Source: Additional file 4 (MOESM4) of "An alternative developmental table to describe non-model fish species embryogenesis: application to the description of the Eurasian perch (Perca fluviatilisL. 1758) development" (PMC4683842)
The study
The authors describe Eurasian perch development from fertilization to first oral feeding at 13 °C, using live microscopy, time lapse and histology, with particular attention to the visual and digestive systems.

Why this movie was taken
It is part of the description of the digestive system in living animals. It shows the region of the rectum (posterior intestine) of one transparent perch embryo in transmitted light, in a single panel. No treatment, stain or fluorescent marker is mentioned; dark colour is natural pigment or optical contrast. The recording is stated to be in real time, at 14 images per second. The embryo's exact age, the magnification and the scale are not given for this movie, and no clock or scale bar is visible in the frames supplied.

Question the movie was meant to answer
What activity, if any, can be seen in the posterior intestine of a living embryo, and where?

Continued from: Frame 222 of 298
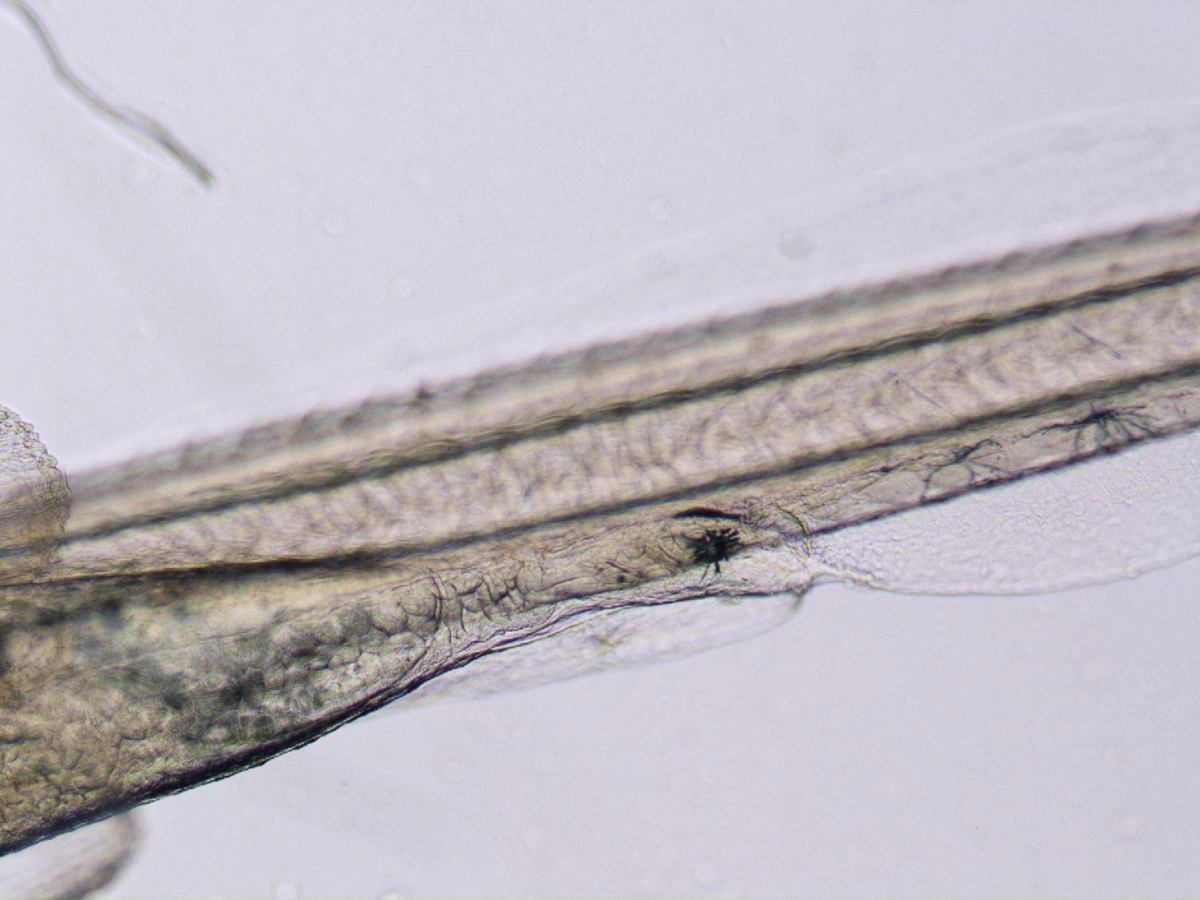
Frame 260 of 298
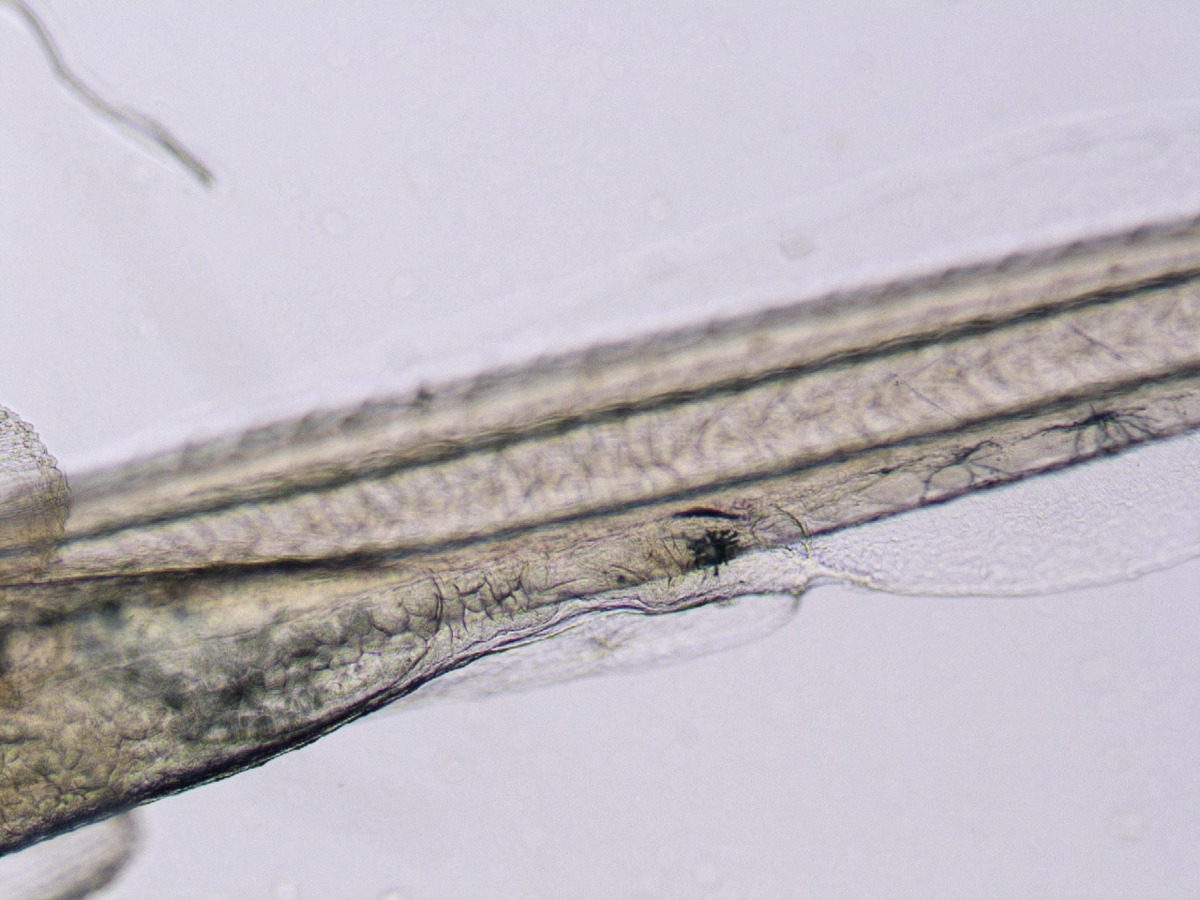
Relaxation now follows the constriction toward the head, and this rebuilds the pinch-and-bulge shape seen at the start of the movie. During these 2.7 s the ventral outline drops outward first beneath the compact melanophore and then at positions successively ahead of it, making a new bulge. Farther forward it remains drawn in. The pinch is therefore the part of the passing contraction that has not yet relaxed, rather than a fresh squeeze at that site.

Circular muscle has probably released in the same vent-to-head order in which it contracted, allowing fluid or soft tissue to fill the freed stretch, although neither muscle nor flow is visible. Inside, the terminal folds settle near their starting positions and become tight, curved transverse folds again. The standing folds farther forward drift back toward the vent.

The tail settles slightly from its tilt, much less than the gut outline moves. A constriction and then a relaxation both moving toward the head make a retrograde wave the best reading. The swelling near the vent lessens further, and nothing is seen leaving it.

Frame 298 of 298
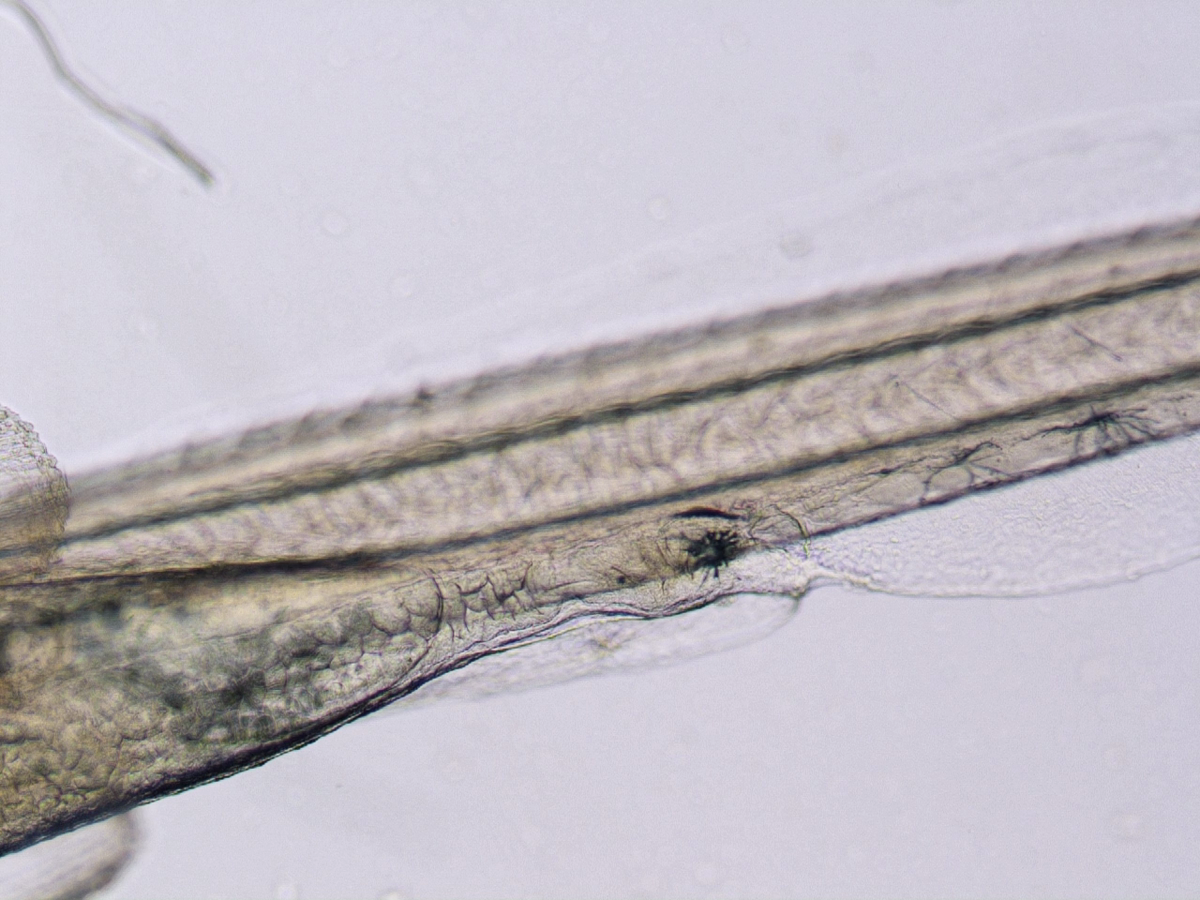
The forward pinch relaxes from its vent side over these last 2.7 s, so the relaxed stretch continues to lengthen toward the head. The indentation shallows but is still present, and the bulge beneath the compact melanophore remains. Circular muscle is probably releasing there, with fluid or soft tissue easing into the space.

The folds beside the melanophore resume a slow creep toward the head, while the standing folds farther forward move back toward the vent and nearly regain their starting places. This is the same pair of opposed drifts seen in the opening seconds, with the same pinch ahead of the same bulge. The rectum has therefore returned to nearly its starting phase after about 20 s, which suggests a repeating cycle. One return cannot show that the interval is regular. The axis and tail move only slightly.

Across about 21 s, the movie shows one full constriction that begins beneath the melanophore, runs toward the head and relaxes in the same order, together with the end of what was probably an earlier one. That is retrograde hindgut motility. It could mix contents or draw water inward, but neither transport nor expulsion is visible, and the frames do not show whether nerves or muscle alone drive it.

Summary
The perch rectum is a folded epithelial tube ending at the vent. Smooth muscle in its wall probably narrows it and moves its folds and fluid, though neither muscle nor flow is visible. At 0 s the ventral outline was pinched ahead of a bulge beneath the compact melanophore; the pinch relaxed over about 5 s. From about 7–8 s a new constriction formed beneath the melanophore, with the ventral side lifting and the dorsal side moving ventrally. It ran toward the head, covering more than half the way to the standing folds in about 4 s, while tissue near the vent swelled from about 8 to 11 s. Terminal folds were driven toward the head until about 11 s; the standing folds farther forward followed until about 14 s. Relaxation then ran the same way, from about 15.5 s beneath the melanophore to about 21 s ahead of it, so the original pinch and bulge returned. The tail tilted dorsally, mostly at 11–14 s, and settled partly back later.

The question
The movie answers this well for one cycle. The posterior intestine is motile, and the activity is a slow retrograde constriction of the rectum that starts beneath the compact melanophore, a short distance ahead of the vent. Frames 116–184 show it forming and moving toward the head; frames 222–298 show relaxation following in the same order. Fold displacement lags by about 3 s farther forward, which supports that direction, although elastic coupling could contribute. Body movement is smaller and does not have this pattern. In fed zebrafish larvae, rectal contractions also run more often toward the head than toward the vent [PMC11611181]. The likeness of about 0–1 s and 20–21 s suggests a cycle near 20 s, but one return does not establish a regular rhythm. Nervous control, transport of contents and expulsion are not shown.

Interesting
1. The pigment streak on the dorsal side of the rectum moves toward the compact melanophore from about 7 s, is nearest at about 11 s, and then withdraws. Pigment transport is an unlikely cause because the whole streak shifts as the ventral wall lifts. The ring of gut wall probably pulls both sides inward. Moderately sure; image smooth muscle in cross-section, or block contraction and see whether the streak stops moving.

2. As the constriction forms, tissue near the vent swells and the folds ahead are displaced toward the head. Fluid may be split by the squeeze and held behind a closed vent, or soft tissue may simply be pushed both ways. The retrograde wave might later draw water inward. Low confidence; follow fluorescent dye or beads in the lumen and in the surrounding water.

3. The standing folds farther forward slide back and forth but are not visibly pinched. They may be moved passively by the terminal contraction, or by longitudinal muscle of their own. Unsure; image muscle calcium along the gut. In zebrafish, the earliest gut movements are muscle-driven without neurons [PMC5319669], so a longer recording with and without tetrodotoxin would test both the rhythm and the need for nerves here.

